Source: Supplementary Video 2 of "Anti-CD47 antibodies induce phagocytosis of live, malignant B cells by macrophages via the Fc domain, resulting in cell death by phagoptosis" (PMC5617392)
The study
The authors co-culture human malignant B-cell lines with human macrophages and test how antibodies to CD47, a surface protein that inhibits phagocytosis, affect the B cells and their interaction with macrophages.

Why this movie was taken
It belongs to the time-lapse experiments following individual 697 cells (a human pre-B leukaemia lymphoblast line) mixed 1:1 with macrophages derived from human U937 cells. Anti-CD47 antibody is presumably present, but no caption confirms it. The lymphoblasts are loaded with JC-1, a mitochondrial dye that is red when membrane potential is normal and green when mitochondria are depolarised; the authors use this to judge viability. Macrophage nuclei are stained blue with Hoechst 33342. Fluorescence is overlaid on grey phase images, in a single panel. The file opens with a text card, and the authors added coloured arrows. In these experiments images were taken every 150 s for 6 h; the span of this clip and its scale are not stated.

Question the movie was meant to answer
How do macrophages and lymphoblasts interact, and does the lymphoblasts' JC-1 signal change, and if so when?

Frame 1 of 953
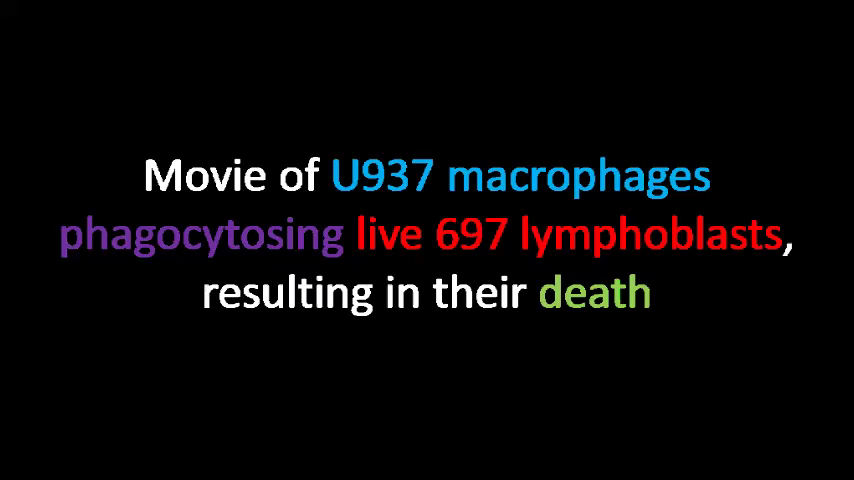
A macrophage decides whether to eat a neighbouring cell by weighing "eat" against "don't eat" signals. On the lymphoblast, CD47 normally engages SIRPα on the macrophage, which recruits SHP-1 and SHP-2 phosphatases and restrains the actin and myosin machinery that builds a phagocytic cup. An anti-CD47 antibody, presumably present here, can block that brake, and its Fc tail may also engage macrophage Fc receptors. Once a target is enclosed, the phagosome normally fuses with lysosomes, acidifies and digests it.

The experiment pairs U937-derived macrophages, identified by Hoechst-stained nuclei, with 697 pre-B leukaemia cells carrying JC-1. Polarised mitochondria concentrate JC-1 into aggregates; when the potential collapses, the dye reverts to its monomer form. The order of events matters: if engulfment precedes depolarisation, the macrophage took in a cell with working mitochondria, whereas the reverse would suggest clearance of a cell already dying. JC-1 reports mitochondrial potential, so death itself is an inference from it.

No cells are visible yet, so their starting state is unknown. The opening card states the authors' conclusion, that macrophages phagocytose live lymphoblasts and this kills them; the coming frames must show whether uptake really comes first.

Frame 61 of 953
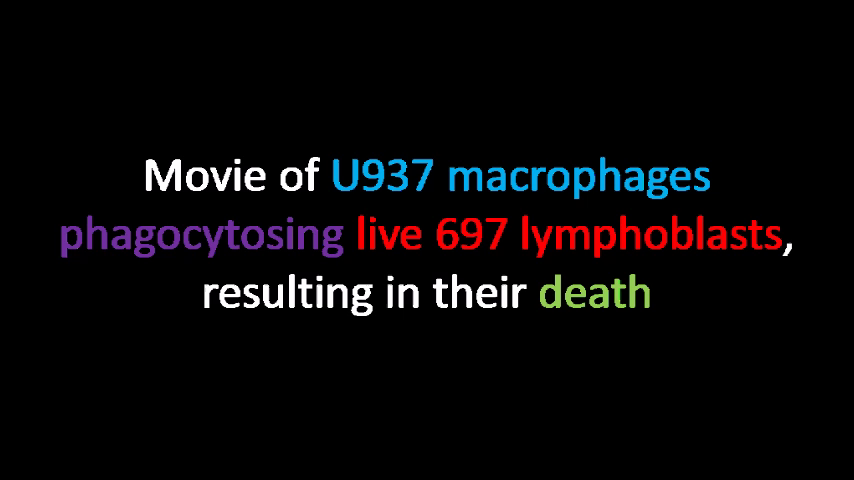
Neither the macrophages nor the lymphoblasts have appeared yet: the title card is still showing, so this interval records no biology and no experimental time can be counted from it. Whether the lymphoblasts begin with polarised mitochondria, and whether any are already touching or inside a macrophage, remains unknown.

The first frame with cells will therefore matter as the baseline. A lymphoblast that starts outside a macrophage with strong JC-1 aggregate signal would be a fair test of live-cell uptake; one that already shows mainly monomer signal, or is already enclosed, would not.

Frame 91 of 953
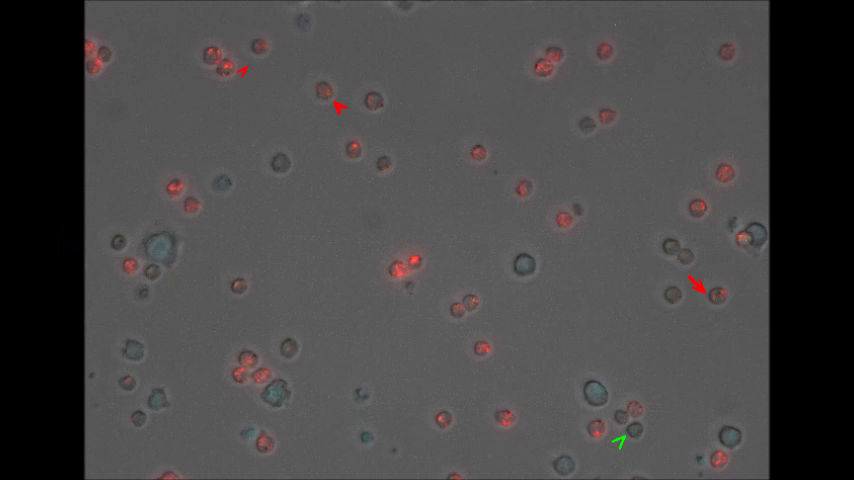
Most lymphoblasts begin with energised mitochondria: these small round cells show JC-1 aggregate signal in patches, often toward the rim, as expected when mitochondria are confined to the thin cytoplasm around a large nucleus. The lymphoblast marked by the thick arrow is one of them and has no macrophage touching it, so it offers the fair baseline for testing live-cell uptake.

The population is mixed, though. Several similar-sized cells, including one picked out by the open arrowhead near a macrophage, have little aggregate signal although they look unengulfed. They are probably depolarised or poorly loaded lymphoblasts, so some loss of potential may occur without phagocytosis, and only cells followed individually can settle the order.

The macrophages, larger and Hoechst-positive, are sparse; some are smooth and round, others have irregular, probably ruffling edges. One near the arrowed cell already abuts an aggregate-positive lymphoblast, but a single view cannot separate adhesion from early engulfment.

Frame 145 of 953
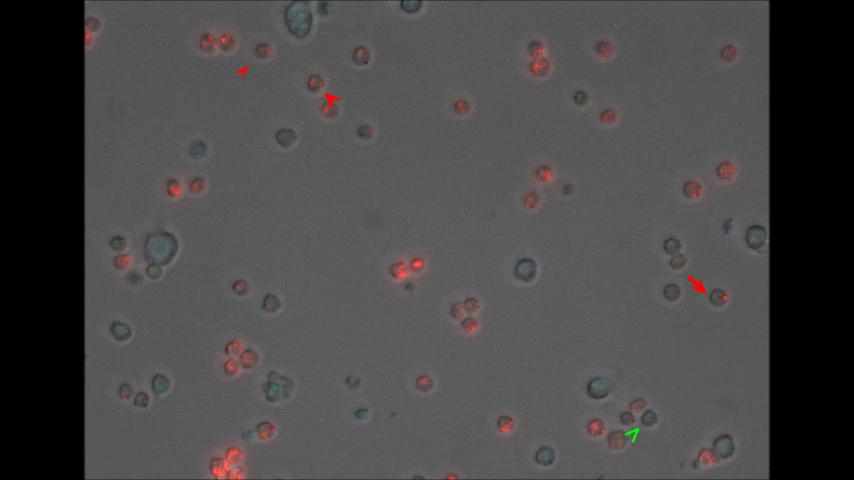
The macrophage beside the arrowed lymphoblast loses its aggregate-positive neighbour, but this pair cannot be read as uptake followed by depolarisation. The lymphoblast stays attached and strongly energised while it shifts from the macrophage's side to beneath it; then its outline and all its JC-1 aggregate signal vanish together within one acquired image, about 150 s at the stated cadence, and no monomer signal takes their place. Collapse of mitochondrial potential in an engulfed cell would probably leave some dye behind, so the lymphoblast may instead have slipped past the edge of the field, where this macrophage sits. Engulfment is still possible, but closure of a cup is not resolved and the contact predates the first view.

Contact alone does not commit a macrophage to eating. At lower left, a ruffled macrophage near three energised lymphoblasts ends up separated from them and has become lobed, possibly blebbing under stress. At lower right, another macrophage has closed onto a lymphoblast that still holds its aggregates.

The thick-arrowed lymphoblast remains free and energised, and most other unengulfed cells also keep their potential.

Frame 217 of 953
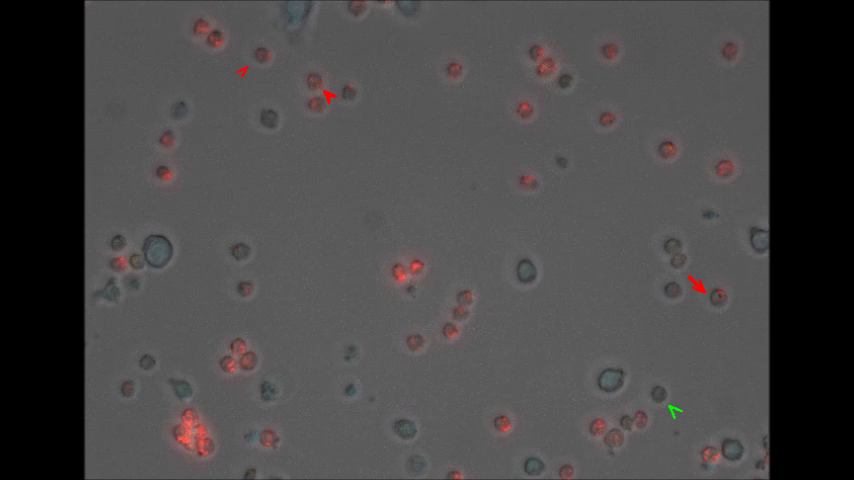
At least one macrophage has probably died, in a way that looks lytic. The lobed macrophage at lower left pushes out one large, smooth, clear bleb, which grows fainter until only a shrunken, granular, Hoechst-positive remnant is left. The cortex probably detached from the membrane and the cell swelled and then leaked, so the earlier lobing now reads as injury. No lymphoblast is visible inside it, and the energised trio nearby keeps its JC-1 aggregates, so this was not a successful meal.

A macrophage near the open-arrowhead cell behaves differently: it puts out a broad, pale protrusion, elongates, then rounds up intact. That could be probing by a lamella or a reversible bleb. The aggregate-poor open-arrowhead cell leaves its cluster and stays free nearby.

I overstated closure by the lower-right macrophage: its lymphoblast still sits beside it, energised. The thick-arrowed lymphoblast also remains free and polarised, so no clear uptake is added here.

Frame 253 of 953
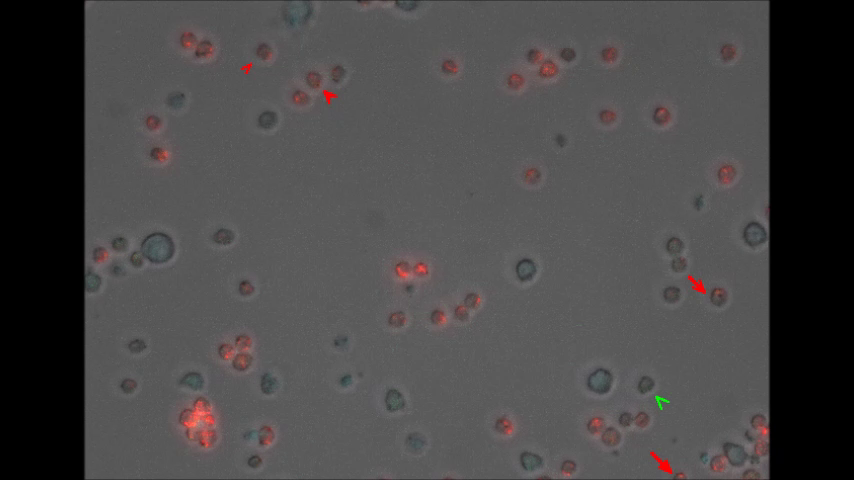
No lymphoblast is clearly engulfed in this interval, so the encounter step may be limiting: macrophages are sparse and most targets lie beyond their reach. The large macrophage at left barely moves, as if adherent, while many lymphoblasts shift singly or in small groups, by crawling or drift. Some clusters hold together, including the energised trio, probably through lymphoblast-to-lymphoblast adhesion.

The macrophages remain active. The lower-right one changes from round to irregular as energised lymphoblasts gather nearby; its original neighbour shifts around its edge yet keeps its JC-1 aggregates. That suggests contact without completed uptake, and shows that proximity alone does not quickly collapse mitochondrial potential. The open-arrowhead cell stays separate from its macrophage and still lacks much aggregate signal.

The burst macrophage's remnant stays granular and shrunken, supporting death. The thick-arrowed lymphoblast remains free and polarised, and a second thick arrow marks another aggregate-positive lymphoblast just entering the field, a new cell to follow.

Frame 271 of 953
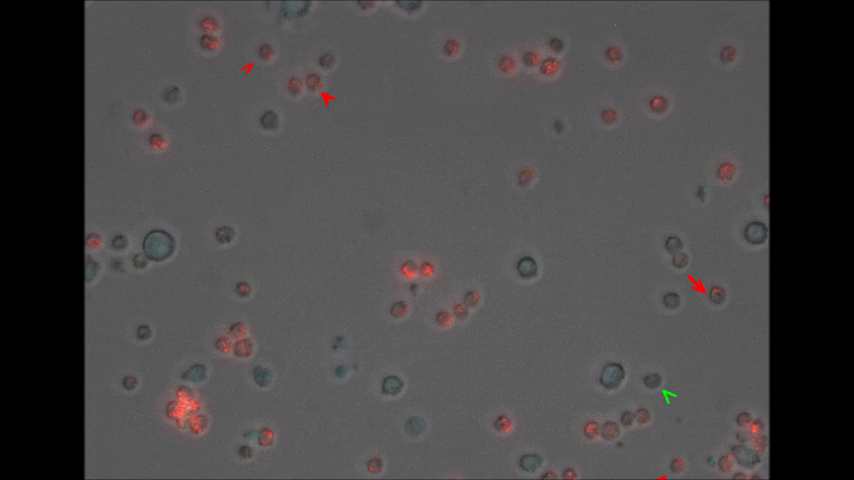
The macrophages still complete no visible meal, and the lymphoblasts mostly keep their mitochondrial potential while moving and rearranging. The energised trio and the larger, tightly packed cluster below it both shift and turn yet stay together with JC-1 aggregates, which supports cohesion between lymphoblasts. An irregular macrophage tapers toward one side near the large cluster, perhaps by protrusion, but takes no cell from it.

The big rounded macrophage at left stays beside a small lymphoblast with weak, mixed JC-1 signal. That cell still looks external, so it is probably partly depolarised without having been eaten, though poor loading is possible. The open-arrowhead cell and its neighbouring macrophage are slightly closer but still separate.

Lymphoblasts around the lower-right macrophage also retain aggregates. The first thick-arrowed cell remains free and polarised; the second has moved fully into view, also energised and without a macrophage attached, giving it a clear pre-contact baseline.

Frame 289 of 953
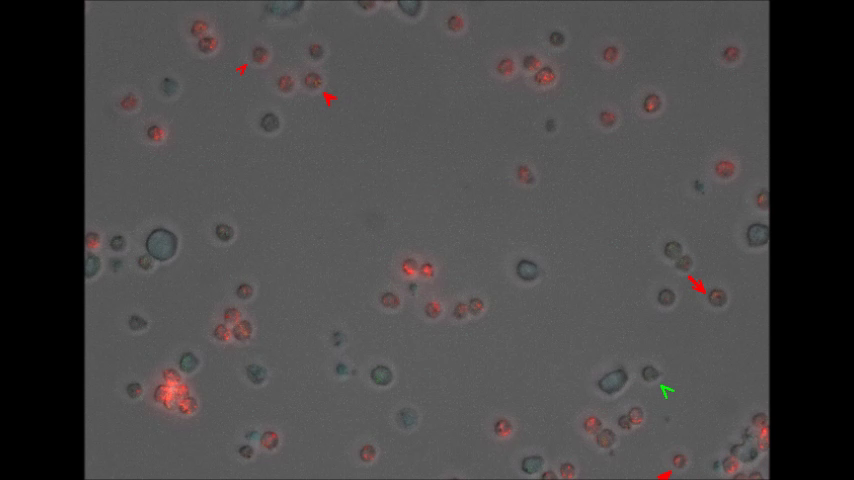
The macrophages are reshaping their cortex more than they are feeding, and the clearest change bears on the open-arrowhead cell. Its neighbouring macrophage goes from round to elongated, with its long axis tilted toward that cell, and the gap narrows slightly without closing. Actin-driven polarisation toward a target would fit, but these macrophages have also lengthened and rounded up without eating, so this could be undirected probing.

The tapered macrophage beside the large lymphoblast cluster has rounded up, so its taper was reversible, and the cluster remains together and energised. A separate round macrophage in the lower centre holds faint JC-1 monomer signal, as it did before. An earlier meal is possible, but so are dye transfer or spectral overlap, and no target is resolved inside.

The lower-right macrophage becomes more lobed among lymphoblasts that keep their aggregates. Both thick-arrowed lymphoblasts remain free and polarised, so uptake is still unproven.

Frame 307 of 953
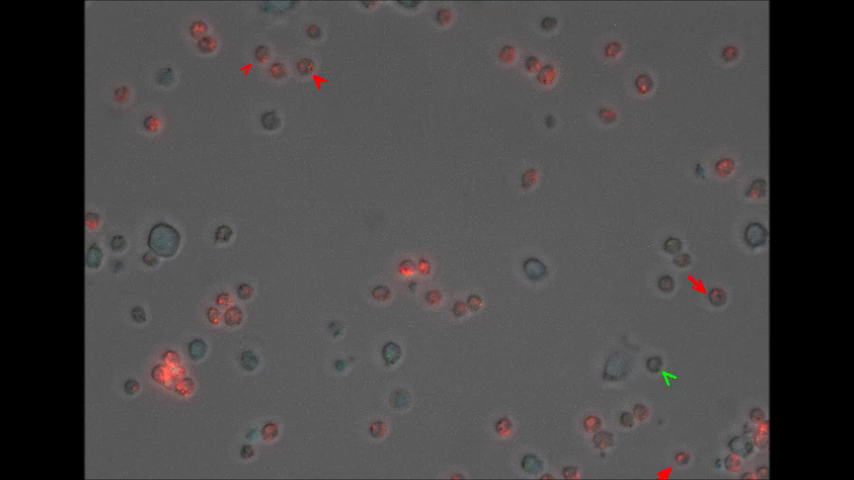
The macrophage beside the open-arrowhead lymphoblast probably flattens and spreads, turning its cortex from a compact shape into broad, thin protrusions. Its dark rim gives way to a pale, ragged body with a wispy extension on the side away from the lower lymphoblasts. This happens within one acquired image step, about 150 s if the stated cadence applies. Arp2/3-driven actin growth can extend a lamella that fast. The same cell has made a broad, pale protrusion and recovered before, but swelling and leakage, as in the burst macrophage, could also make it fade. The wisp does not point straight at the open-arrowhead cell, which stays outside across a narrower gap, so capture has not begun.

The round lower-centre macrophage lengthens while keeping its faint monomer signal. The one by the large cluster moves slightly away from it without taking a cell. Both thick-arrowed lymphoblasts, and the two marked by notched arrowheads at the top, remain free and energised.

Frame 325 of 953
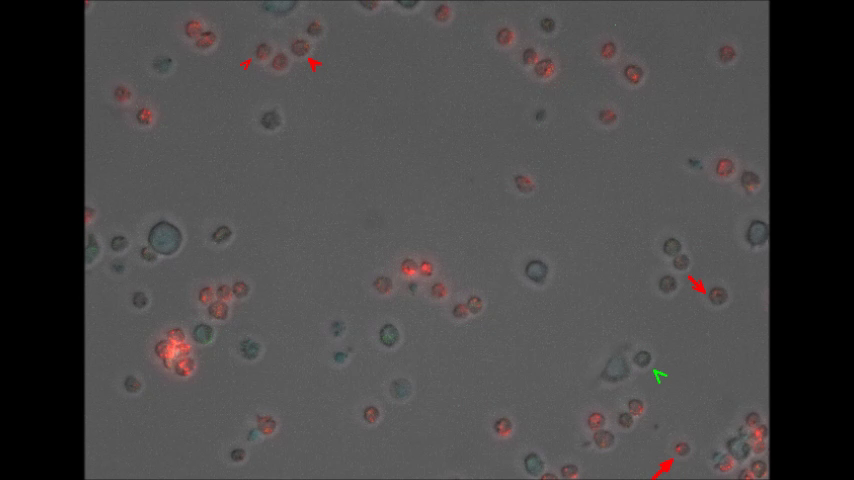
The spread macrophage and the open-arrowhead lymphoblast have closed most of the gap between them, so the pair is at or near first contact. The macrophage keeps a distinct, now more triangular body with an extension, which favours spreading over the lysis I had left open. The lymphoblast covers most of the distance itself, by crawling, drift or perhaps a thin unseen tether. It is still a separate round cell with little aggregate signal, so its depolarised or poorly loaded state predates any uptake.

The macrophage by the large cluster now shows JC-1 monomer signal along one edge. No lymphoblast has disappeared into it, so dye transfer or an unseen earlier meal is only a guess. The round lower-centre macrophage has rounded up again, with its monomer signal more scattered.

A fourth energised lymphoblast joins the trio, supporting adhesion between lymphoblasts. Both thick-arrowed cells stay free and polarised.

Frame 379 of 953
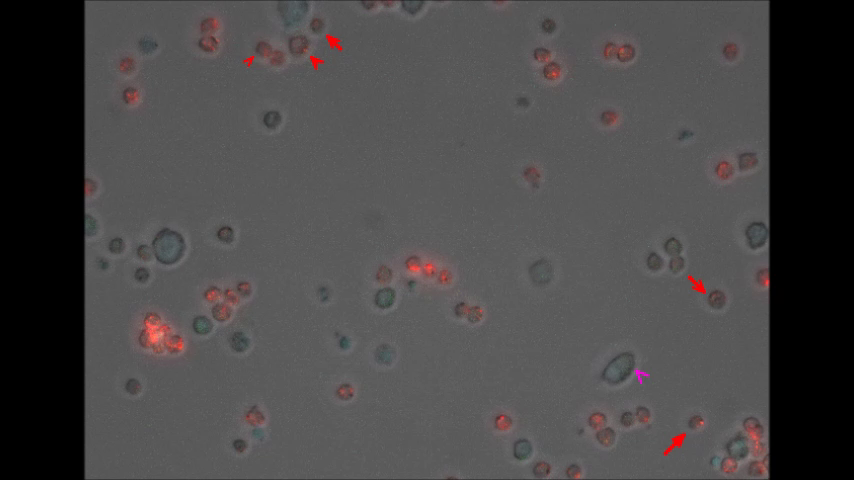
The macrophage has most likely just engulfed the open-arrowhead lymphoblast, the clearest uptake so far. The pair first touch end to end. By the next acquired image, about 150 s later at the stated cadence, the lymphoblast is gone, and the macrophage is a fuller oval with a sharp rim. A cup probably zipped around the target by actin growth and then closed, though closure itself fell between images. Faint JC-1 monomer signal, seen in the lymphoblast at contact, appears inside the macrophage in that same image and then fades; it is close to background, but favours enclosure over escape out of focus. The macrophage's intact recovery rules out the lysis I left open earlier.

This lymphoblast lacked aggregate signal well before contact, so the event cannot show that eating a polarised cell depolarises it.

The macrophage in the right-centre, unattached to any target, abruptly turns pale and loses its rim, by spreading or leakage. At the top, another macrophage extends beside lymphoblasts that retain aggregates, including one newly marked by a thick arrow: possible live targets. The earlier thick-arrowed cells remain free and energised.

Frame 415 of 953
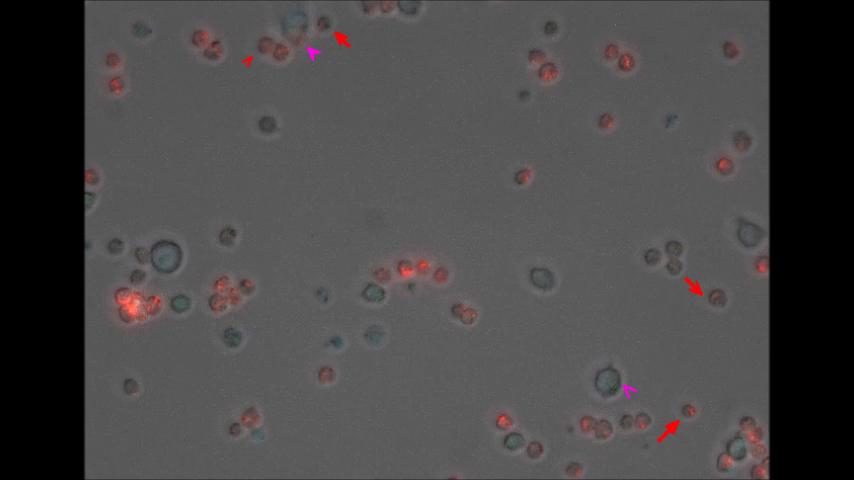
The macrophage at the top has probably taken in an energised lymphoblast, the best evidence so far for live-cell uptake. This target, marked by the broader notched arrowhead, begins as a distinct cell with JC-1 aggregates against the macrophage's lower edge. By the next acquired image it has lost its sharp outline, as if a thin actin-driven cup were spreading over it. One image later, about 5 min in all at the stated cadence, it is no longer a separate cell, and only weak aggregate signal remains at the macrophage's edge. Enclosure thus seems to begin before potential is fully lost, although overlap and blur could weaken the signal, and cup closure is unresolved.

Neighbouring lymphoblasts, including the thick-arrowed one, stay outside and energised, so the macrophage has not taken every cell within reach.

The pale right-centre macrophage regains its rim, favouring reversible spreading over the leakage I left open. The macrophage that took the open-arrowhead cell rounds up, still intact.

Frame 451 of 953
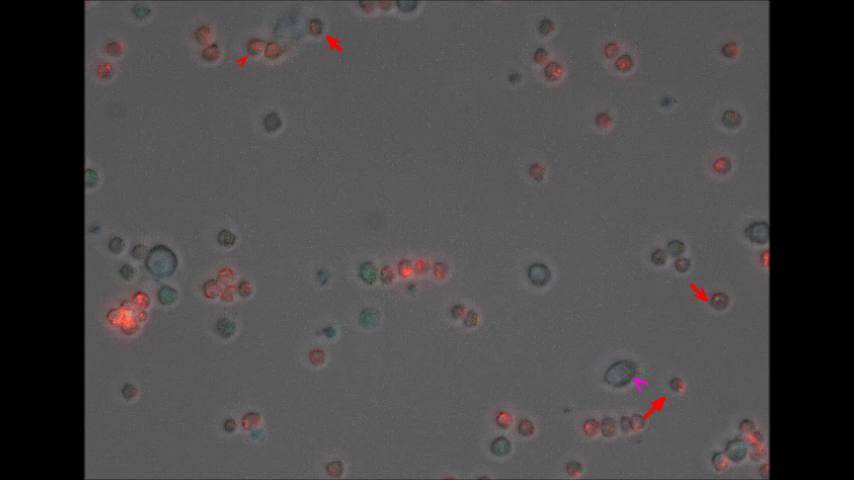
The top macrophage shows no sign of releasing its probable meal. Over about 5 min at the stated cadence, no separate lymphoblast re-emerges, which strengthens the case for engulfment. The remaining JC-1 aggregate signal fades to little more than a smear beside a neighbouring lymphoblast. Loss of potential after enclosure would fit, but the macrophage also becomes paler and less sharply outlined, probably by spreading, so focus or overlap could hide a target that is still polarised.

The macrophage that took the open-arrowhead cell is intact and reshaping again, from round to a tapered oval. The lower thick-arrowed lymphoblast approaches it, roughly halving the gap between them, with aggregates on its far side. Crawling lymphocytes often carry mitochondria at the rear, so this may be active migration, though drift is possible. It is still energised and free, making it a good candidate for uptake from a known polarised baseline.

The four lymphoblasts below close into a row, again suggesting mutual adhesion.

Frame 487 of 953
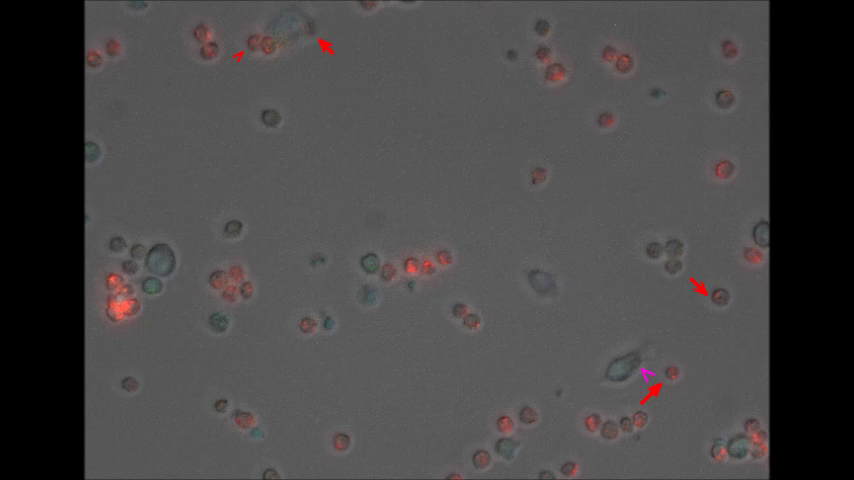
The top macrophage has probably begun to engulf a second energised lymphoblast, the one under the thick arrow. This lymphoblast keeps its round outline for one image step, then within the next (about 150 s at the stated cadence) is reduced to a narrow, blurred profile at the macrophage's broad, pale edge. An actin-driven cup spreading over it would fit. A little JC-1 aggregate signal is still visible, so uptake probably starts before the potential is lost, though partial overlap by a thin lamella would look similar. The two lymphoblasts on the macrophage's other side stay distinct and energised.

The macrophage that took the open-arrowhead cell lengthens and puts out a thin, ragged protrusion, so an earlier meal has not stopped its motility. The lower thick-arrowed lymphoblast moves closer, still free and polarised, but the protrusion does not point straight at it.

The right-centre macrophage turns pale and elongated again, probably another round of spreading.

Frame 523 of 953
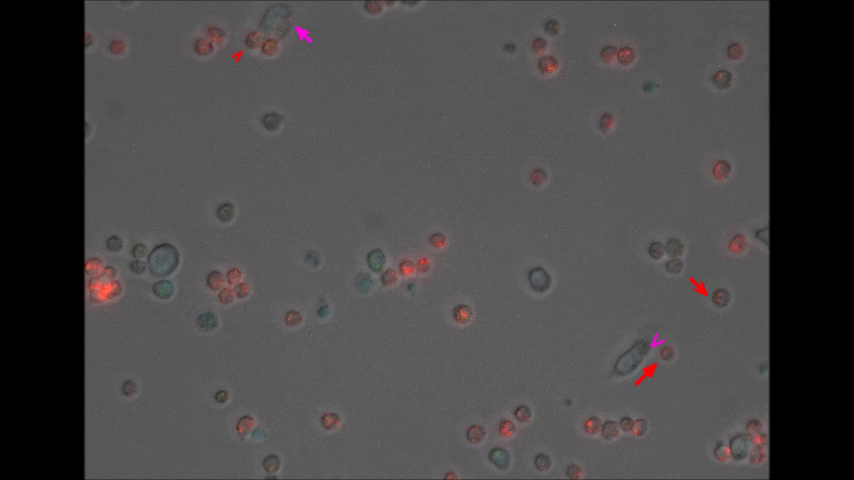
The top macrophage has probably finished taking in its second energised lymphoblast. One image step after the narrow profile seen before (about 150 s at the stated cadence), the thick-arrowed cell is no longer separate. One step later the macrophage has contracted into a more compact, better-defined oval with only specks of JC-1 aggregate signal near that edge. Cup closure followed by cortical retraction would fit, with potential falling during or soon after enclosure, though overlap could also dim the signal. Its two other neighbours stay outside and energised.

Disappearance alone is imperfect evidence: in the centre, two touching lymphoblasts merge into one profile with no macrophage present, probably by stacking.

The macrophage that took the open-arrowhead cell draws in its long protrusion and shows a dark, rounded bulge at the end facing the lower thick-arrowed lymphoblast, possibly its earlier meal. That lymphoblast is now very close, still external and polarised. The right-centre macrophage rounds up again, supporting reversible spreading.

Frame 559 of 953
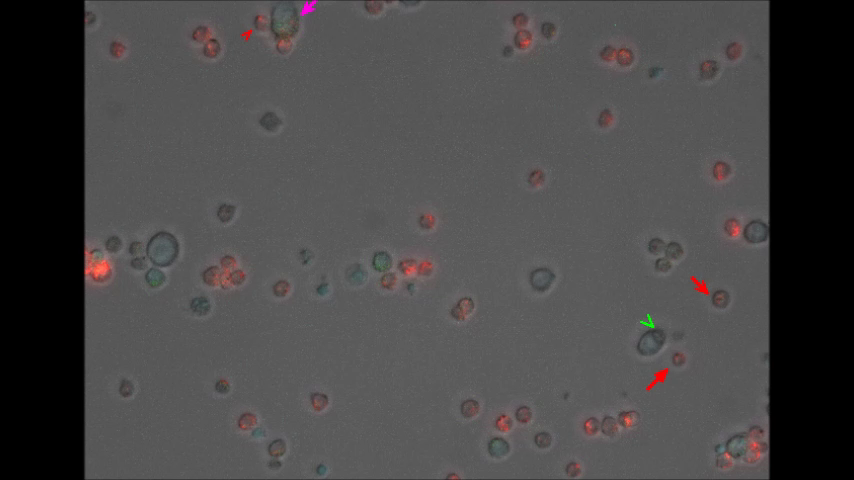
The macrophage that took the open-arrowhead lymphoblast now probably shows that meal as a phagosome. As its body shortens from a spindle to a compact oval, the dark bulge becomes a rounded compartment at the same end, though a folded cortex could look similar. It holds no clear aggregate signal. The authors' arrowhead here returns to the code it carried before uptake, the one their title card uses for death; this cell lacked aggregates before contact, so the change of mark is not evidence of a new depolarisation. The neighbouring thick-arrowed lymphoblast stays close, external and polarised.

The top macrophage pales, then contracts into a sharply rimmed oval with speckled JC-1 monomer signal in its lower half, where little was evident before. Its probable meals may be losing mitochondrial potential after uptake, although an energised lymphoblast pressed against that edge could contribute signal.

In the centre, the merged pair partly separates again, supporting stacking. At the right edge, another macrophage moves into view and rounds up beside an energised lymphoblast without enclosing it.

